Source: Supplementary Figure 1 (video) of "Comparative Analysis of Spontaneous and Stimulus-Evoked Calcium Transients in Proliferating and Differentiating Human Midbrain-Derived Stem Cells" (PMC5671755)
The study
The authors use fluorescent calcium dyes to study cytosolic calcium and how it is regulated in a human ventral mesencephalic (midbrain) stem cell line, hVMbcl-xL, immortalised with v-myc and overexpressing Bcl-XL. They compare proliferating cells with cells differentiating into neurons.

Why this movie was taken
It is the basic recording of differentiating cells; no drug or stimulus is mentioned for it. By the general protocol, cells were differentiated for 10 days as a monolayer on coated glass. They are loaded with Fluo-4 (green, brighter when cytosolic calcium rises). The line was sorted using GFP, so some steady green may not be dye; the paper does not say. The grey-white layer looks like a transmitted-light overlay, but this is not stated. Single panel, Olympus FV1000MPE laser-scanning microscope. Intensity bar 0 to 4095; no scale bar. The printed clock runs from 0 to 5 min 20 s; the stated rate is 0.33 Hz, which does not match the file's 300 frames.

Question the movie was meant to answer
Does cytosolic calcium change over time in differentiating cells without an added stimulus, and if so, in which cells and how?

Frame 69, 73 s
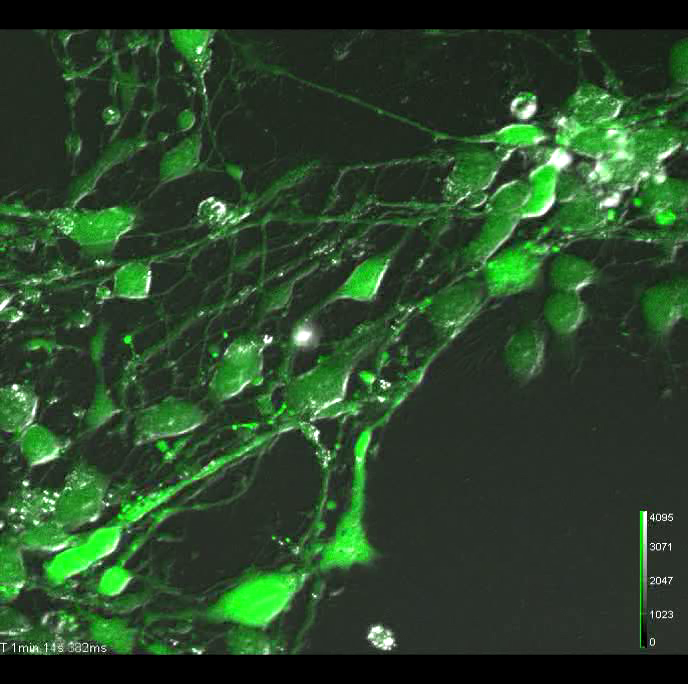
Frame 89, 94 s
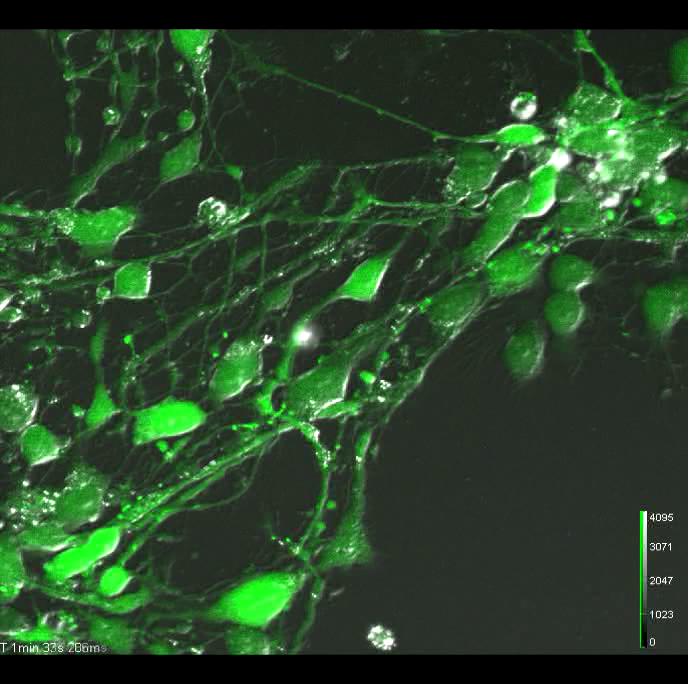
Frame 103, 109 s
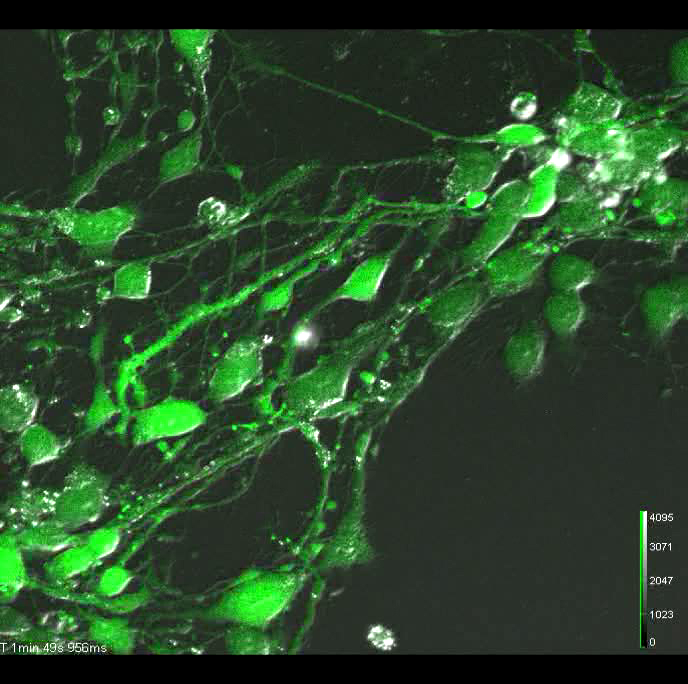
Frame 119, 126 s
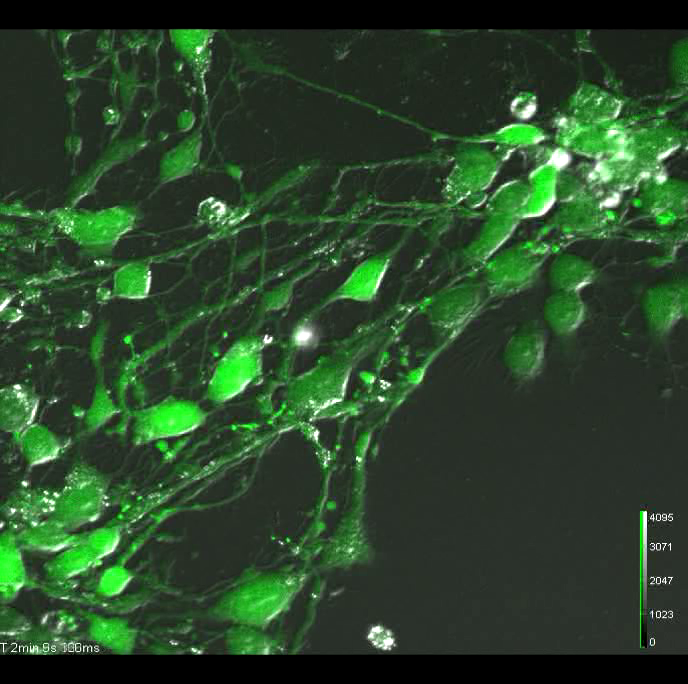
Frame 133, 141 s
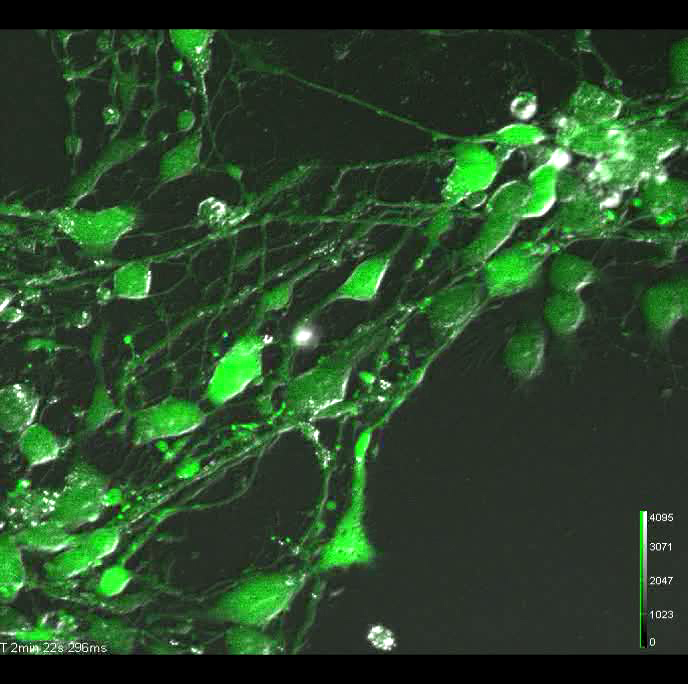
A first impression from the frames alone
The small triangular soma seems to lead its oval neighbour in two separate active epochs, with brief pulses beside a long plateau. Seen: the triangular soma is raised from about 73 s, before the oval soma's first rise at 80-94 s. It is raised again by 228-236 s, before the oval soma's second rise at 239-248 s. Both are low between about 146 and 220 s, and both are fading by 306 s. In the second epoch the triangular soma appears to dip near 246 s and brighten again by 256-264 s, while the oval soma climbs smoothly. The notes describe only the second triangular rise and do not pair these cells. Inference: the oval cell may integrate pulses from its neighbour, or both may receive the same slow drive at the fork. Two repeats could be chance, and the lag is only a few scans.

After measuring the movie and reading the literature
One cell twice leads its slower neighbour
In a dish of human midbrain cells turning into neurons, one small cell's calcium rose about 16 to 19 seconds before its larger neighbour's in 2 of 2 active periods, but one pair in one film cannot show that either cell drives the other.

The first reader was right about what is visible. A small triangular cell and the oval cell beside it each have two active periods, and the triangular cell goes first in 2 of 2. What links them is untested: there is no dye fill, stimulation, blocker, longer recording or second movie. The one test of close driving that could be run failed, because the oval does not follow the triangle's separate pulses.

The file is 100 scans taken every 3.234 s, stretched to 300 frames by blending. On real scans the triangle is active at 24-43 and 72-93, the oval at 28-46 and 75-97. In the least saturated part of the oval, half-rise comes 16 s and then 19 s later. The order holds at every threshold, although the lag varies from 3 to 7 scans. The ends are delayed too.

Both epochs open with a sharp pulse in the triangle's upper process, at 71 and 223 s. The soma rises over the next scans, and the oval rises steeply 23-29 s after the process pulse. Smaller process pulses were followed by no epoch. The oval's flat plateau is partly display saturation.

Some measurements favour a real link. The traces match (r=0.91) as only 0.26% of distant pairs do, and 0 of 4000 phase-randomised traces did.

Others speak against it. Among slow cells 1.8% of distant pairs match as well, so one accidental match among 44 near slow pairs is expected. Two somata 556 px apart show an equally repeated lead, a distant soma shares the pair's 48-scan interval, and of about ten neighbouring soma pairs only this one qualifies; the oval and its right-hand neighbour swap order. The oval rises almost as a whole, and the gap between the two follows the bent process, so no bridge is seen.

The bent process is not the shared drive, because it fires at other times. Bleed-through is unlikely, since the first rise fills the triangular soma.

I put local coordination in this pair at about 55%, split between an unseen shared signal and slow signalling, and chance at about 42%.

Figure 2 of the source paper shows stills of this field with arrows on other cells, and the text read counts active cells without pairing them. Correlated progenitor pairs are already known, as is clustered and process-borne activity in human NT2 neurons. What remains new is one example of a pulsing leader beside a plateau follower. It is modest and undecided.

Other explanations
1. Chance alignment of independent slow oscillators, about 42%. For: two epochs only, selected pair, 1.8% background among slow cells, a distant soma pair with the same behaviour, and no repeated lead in the other roughly 9 neighbouring soma pairs. Against: rare in the all-pair test (0.26%), and onsets and offsets both match.

2. Shared drive from the bent process and fork, about 2%. Against: its main events are at scans 34, 60 and 91: after both first rises, in the quiet interval, and at the end of epoch 2. The scan-60 event produced no epoch in either soma. Another, unseen shared drive is not excluded and is counted above.

3. Bleed-through or an overlying neurite making the triangle's first rise, <1%. Against: the rise spreads through the neck and fills the triangular outline in both epochs while the fork is dark. That process and soma are one cell is inferred, not dye-proven.

4. Lag made by clipping, blended frames or drift, <1%. Against: it survives in the largely unclipped pole, on real scans, with drift <=0.4 px. Clipping does create much of the smooth plateau.

5. Oval counts or integrates individual pulses (the reader's stronger inference), about 6%, inside the signalling share. For: the steep rise follows the first process pulse by 7-9 scans in 2 of 2 epochs. Against: no pulse-by-pulse following; zero-lag correlation negative in epoch 1, mixed in epoch 2, and the high values at 5-6 scans lag disagree between epochs and regions. Integration too slow to show pulses is not excluded.

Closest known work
NEAREST: PMC4166320 (opened by keyword): lagged cross-correlation of spontaneous calcium in mouse ES-derived neural progenitors; it cites correlated progenitor pairs (Owens & Kriegstein 1998) and gap-junction networks. Same: slow correlated pairs, lag analysis. Left as new: only the particular pattern, a pulsing leader with process-first onset beside a plateau follower, in one human midbrain pair.
PMC3342170 (opened by keyword): human NT2 neurons with synchronised activity within clusters and activity propagating along processes; astrocyte waves use gap junctions and purinergic signals. Differs: no repeated pulsing leader and plateau follower in the passages read.
PMC3893197 (opened by keyword): slow store-dependent oscillations with repeated multicellular synchrony in striatal slice. Differs: co-activity, not order.
PMC5845705 (opened by keyword): gap junction and GABA effects on synchrony in human pluripotent-derived networks. Differs: network scale.
PMC6927941 (opened by keyword): calcium elevations lasting to 300 s in striatal neurons, so long plateaus are known.
PMC8534573 (opened by keyword): differing oscillation rates in somata and processes of differentiating neural stem cells; mostly isolated cells.
PMC3469499 (opened by keyword): nanotube coupling of immature neurons with astrocytes; mechanically evoked.
PMC3598966 (abstract only): purinergic calcium waves into neighbouring cells.

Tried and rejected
Circular-shift test: 0 of 77 shifts reached the observed value, but the highest null (0.902) is the same alignment reached through the lag window, and two nearly periodic epochs give few independent shifts; not relied on. Onset map at 40% of clipped amplitude made the oval centre look early; clipping biases it, so dF/F threshold maps and an axis profile replaced it and show no clear wave. Fork as common drive: rejected. Pulse-following by the oval: not found. Oval bump at scans 52-57 as a third paired event: rejected because it starts before the process pulse. Shared 47-48 scan interval as a signature of the pair: dropped, because a distant soma (number 2) also has 48. Neighbour leads as a general feature of the field: not supported, about 1 of 10 neighbouring soma pairs (hand tally). First timestamp crops were blank; corrected in a check.

